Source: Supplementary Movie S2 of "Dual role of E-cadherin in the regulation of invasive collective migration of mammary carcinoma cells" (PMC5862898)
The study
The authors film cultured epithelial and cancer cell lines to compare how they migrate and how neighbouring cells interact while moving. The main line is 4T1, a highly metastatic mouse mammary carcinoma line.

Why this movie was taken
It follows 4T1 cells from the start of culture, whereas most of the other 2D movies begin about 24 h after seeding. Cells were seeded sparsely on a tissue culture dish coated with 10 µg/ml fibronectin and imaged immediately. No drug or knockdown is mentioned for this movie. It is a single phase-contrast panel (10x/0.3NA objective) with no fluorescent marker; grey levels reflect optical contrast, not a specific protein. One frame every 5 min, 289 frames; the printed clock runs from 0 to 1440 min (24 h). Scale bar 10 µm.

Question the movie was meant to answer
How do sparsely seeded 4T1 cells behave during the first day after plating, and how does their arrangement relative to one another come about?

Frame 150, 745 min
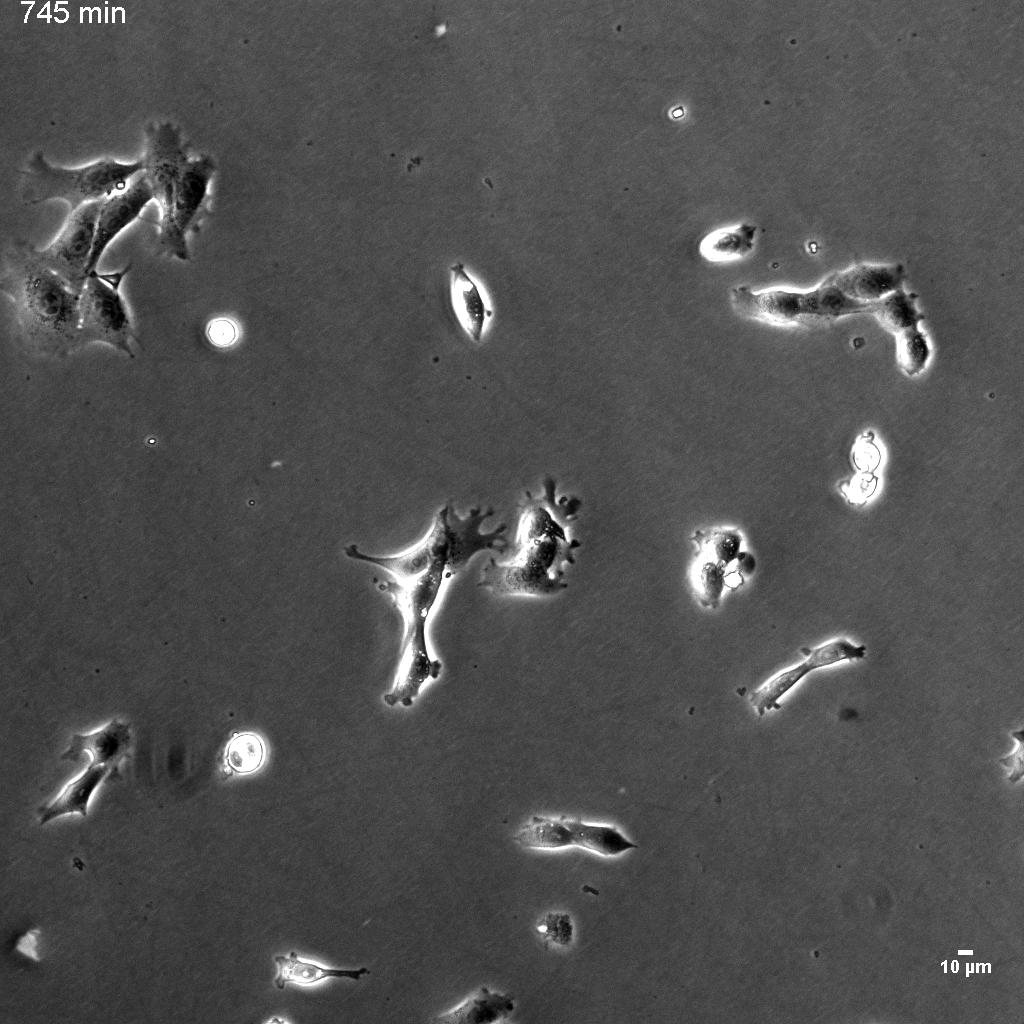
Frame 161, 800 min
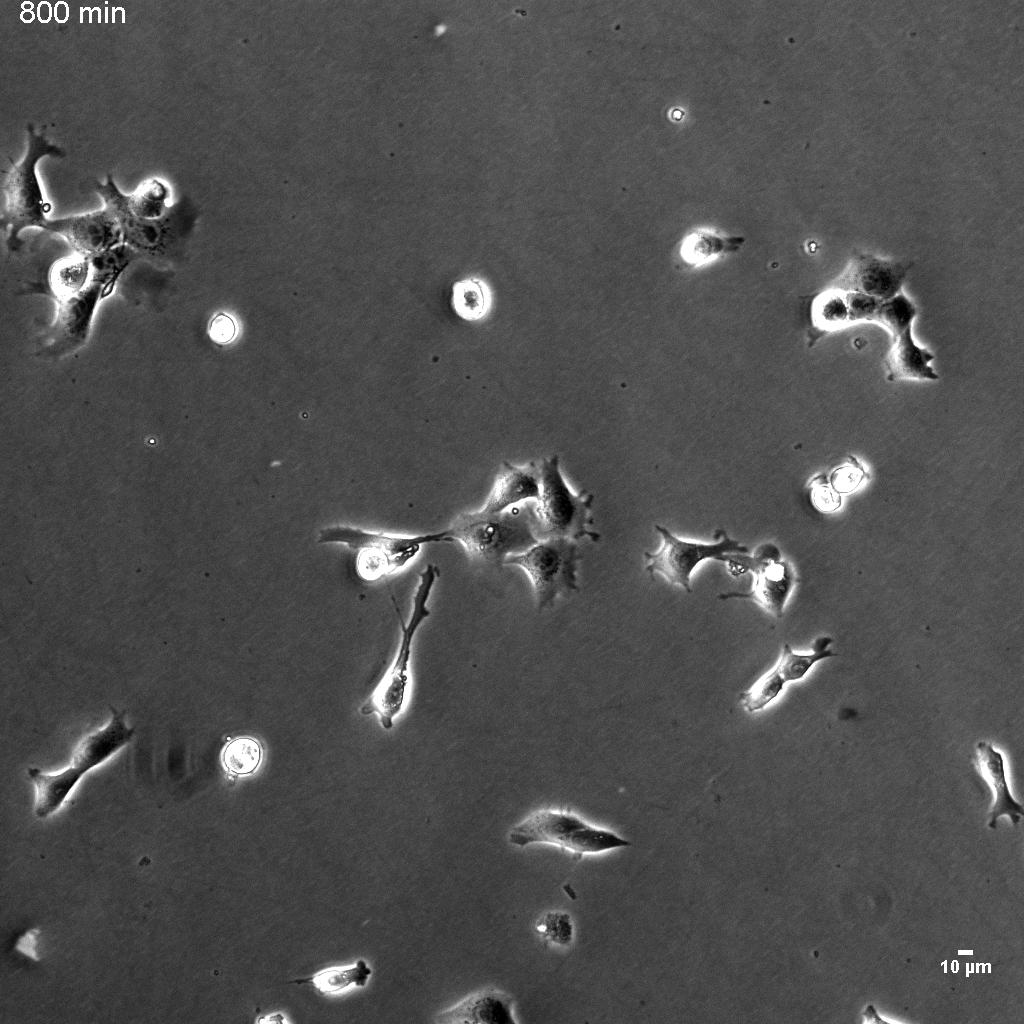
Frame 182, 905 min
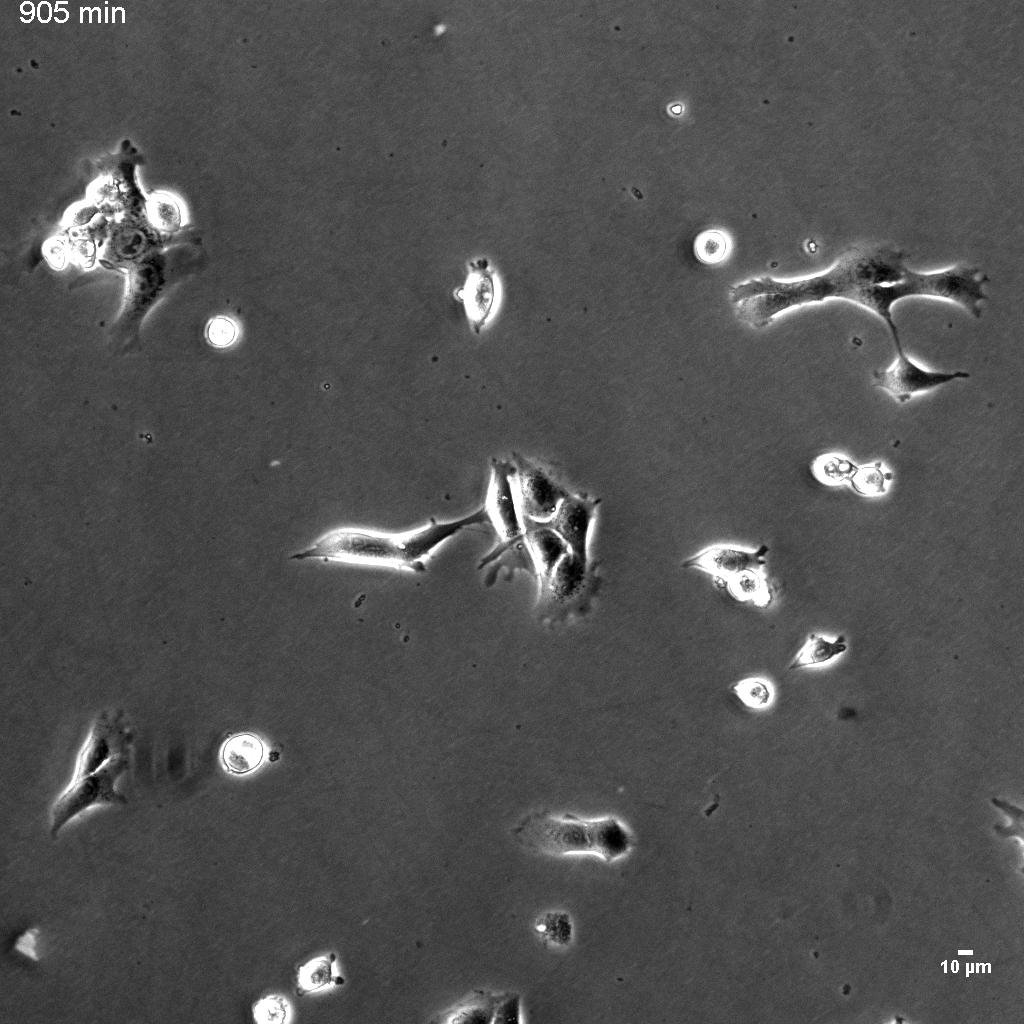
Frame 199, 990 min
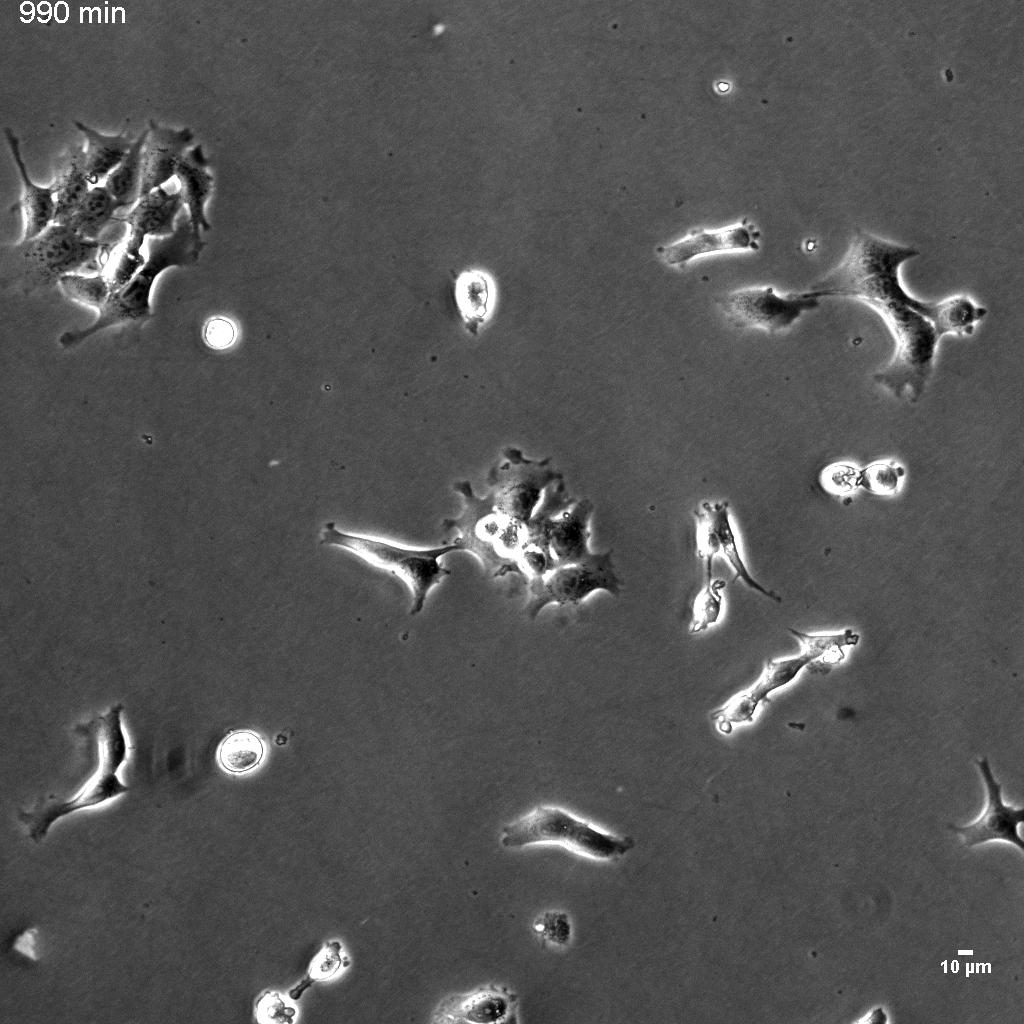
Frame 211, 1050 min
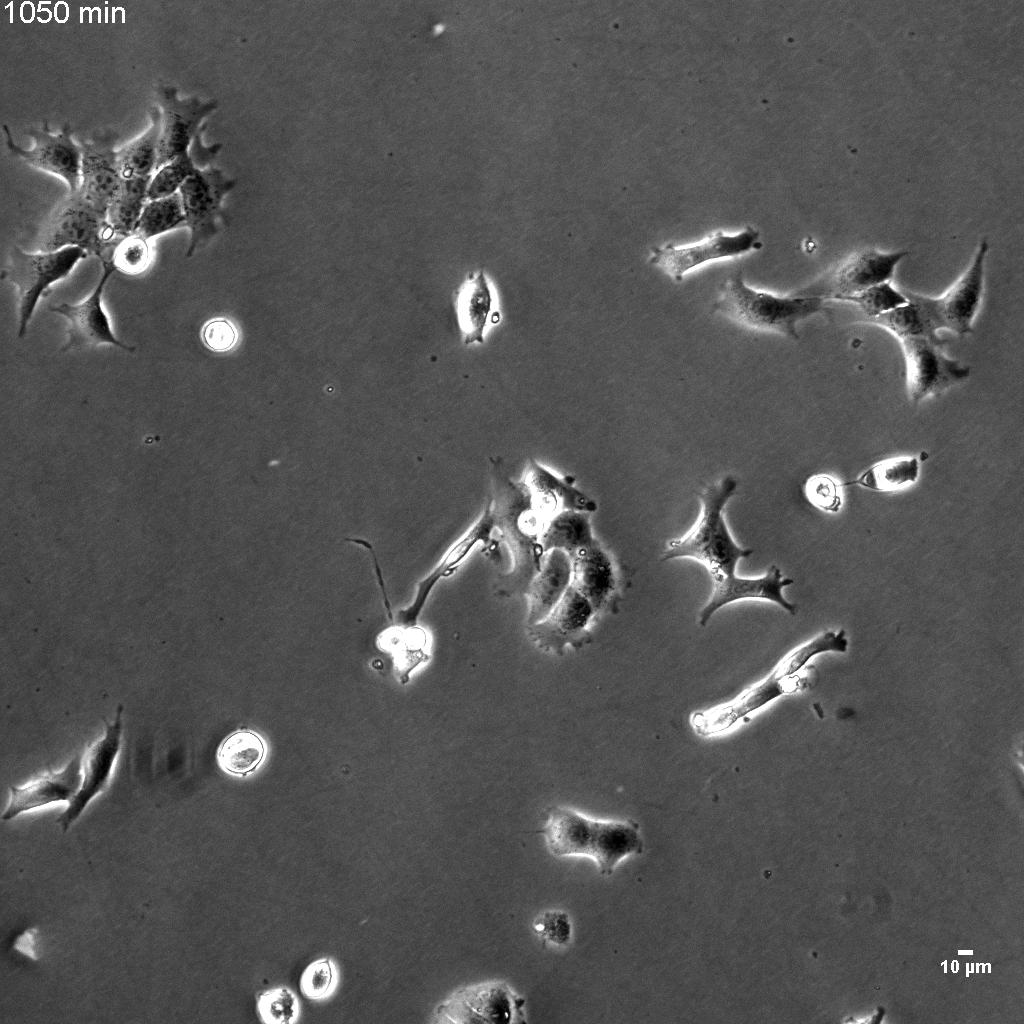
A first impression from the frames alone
A cell that probably failed cytokinesis re-enters mitosis about 12 h later and gives several lobes that collapse. Seen: the cell is deeply furrowed into two lobes at 645-655 min and is one spindle by 695 min. It then flattens with two nuclear regions (about 1245-1310 min), rounds at 1380-1395 min, shows three or more lobes at 1400-1415 min, and is one body with small protrusions by 1425-1440 min. The gap between the two roundings, about 740 min, is close to the roughly 12 h apparently needed by a normally dividing pair in the same field. Inference: doubling did not stop the cell cycle, and the second attempt was multipolar and failed again. It would be a rare view of two successive failures in one unperturbed, isolated cell, with no neighbour to blame. Between the two, it also rounds without cleaving (about 780-860 and 985-990 min), which is unexplained. Two closely apposed daughters or blebbing remain possible.

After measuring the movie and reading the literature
Twin cancer cells that look like one
A cancer cell that seemed to fail to divide twice may more simply be two sister cells that stayed pressed together, as two other pairs in the same film demonstrably did, but the film cannot show membranes or nuclei well enough, and ends too soon, to settle it.

The tests that would decide this (membrane between the nuclei, number of nuclei or spindle poles, fate after 1440 min) cannot be run: the movie has no marker, the rounded cell is saturated, and the film ends. What follows is one cell (n = 1) weighed against its neighbours.

The shapes described are real. The cell rounds at 620 min, cleaves deeply at 645-655 min and shares one outline by 695 min. It later flattens with two nuclear regions, rounds by 1395 min, shows three lobes at 1400-1410 min and is one compact body by 1425 min.

The step from 'one outline' to 'failed cytokinesis' does not hold. Of three other isolated mothers examined in this field, 3 of 3 cleave and then share one outline. The two that could be followed to another division are two cells: in pair B one sister rounds and divides beside its flat partner (frames 216-220) and the other follows 80 min later; in pair A the sisters divide at frames 257 and about 268.

The target partly fits this pattern. The first ball is about the mother's mitotic size (radius about 16 against 17 px) with a thick flat part outside it; the rounded whole is about two mother volumes, as two grown sisters or one doubled cell would be. Lobes come 20 min after rounding, as in B. At 1400 min the picture can be read as one sister just divided and the other still round.

Several measurements speak against that. From 1425 min the body looks single and smooth, and compaction of four daughters would be faster than in control C. The sisters would have to be more synchronous, and their cycle shorter (755 min), than in A and B (815-980 min). The earlier ball lies nearer the undivided body than the lobes, and the fitted lobe volumes do not add up. A bright line between the nuclei looks like a cell boundary, but the same measure reaches 41 in a proven single cell, overlapping proven junctions, so it is suggestive only.

I put two apposed sisters at 60% and double failure at 22%.

The paper uses this movie to say clusters arise partly from cells staying together after division and counts under 2% of 4T1 cells with more than one nucleus; Figures 1-4 and S1 do not show this cell. Spontaneous cytokinesis failure and the multipolar divisions that follow are described in PMC6721694. If true, all that is left as new is one 4T1 example whose second cleavage also collapses.

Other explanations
(1) Furrow regression, binucleate cell, multipolar division that collapses (first reader), about 22%. For: one outline, two nuclear regions, doubled volume, three lobes, then one smooth body; close synchrony is automatic; if the first failed, a multipolar second is likely. Against: one outline after cleavage was seen in 3 of 3 other mothers and 2 of them were two cells; a closed mother-sized ball forms while a thick part is still flat; low prior (spontaneous cytokinesis failure 0.3-0.4% in untreated MGC-803 and MCF-7; under 2% of 4T1 cells with more than one nucleus). Untested: spindle polarity.
(2) Binucleate or re-fused cell with late blebbing or an unfinished bipolar division, about 11%. For: lobes change every 5 min. Against: the three lobes are large and last about 15 min.
(3) Two sisters of which one divides and the other fails or is still in mitosis, about 7%. It would explain the single centre at 286-289; no direct evidence.
Artefact is unlikely: no repeated frames, a fixed nearby speck stays put.

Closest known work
Nearest, opened: PMC6721694 (passages). Live imaging of MGC-803 and MCF-7; untreated controls include spontaneous cytokinesis failure (about 0.3-0.4%) and multipolar division (0.59%, 1.37%), and polyploid cells from failed cytokinesis divide multipolarly more often than bipolarly. Same sequence as claimed; differs in cell line and in heat shock as main condition. Left as new, only if the claim were true: one 4T1 example in which the second cleavage also collapses.
Opened: PMC3208627 (passages): 86-91% of cytochalasin-made binucleate HCT116, H1299 and HeLa cells enter mitosis; p53 loss raises multipolarity. Differs by drug and H2B label.
Not opened (titles and openings): PMC4891019, PMC5355243, PMC13325660: cytokinesis regression then multipolar mitosis; spontaneous multipolar mitosis. PMC6303304: sister correlations in cycle length.

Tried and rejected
Bright-area threshold for body size: inflated by halo, replaced by circle fits to the dark outline with 160-340 degrees coverage. Junction-line brightness: tested on proven single cells and found not specific, so no longer used as proof. Outline solidity as a measure of collapse: failed to separate cleaved pairs from single bodies. Nuclear counting in the rounded body: image saturated. S1 and S8 as controls: too short, crowded; last S1 frame corrupt. 'Two nuclei in one outline' as evidence of failure: proven sister pairs show it too.

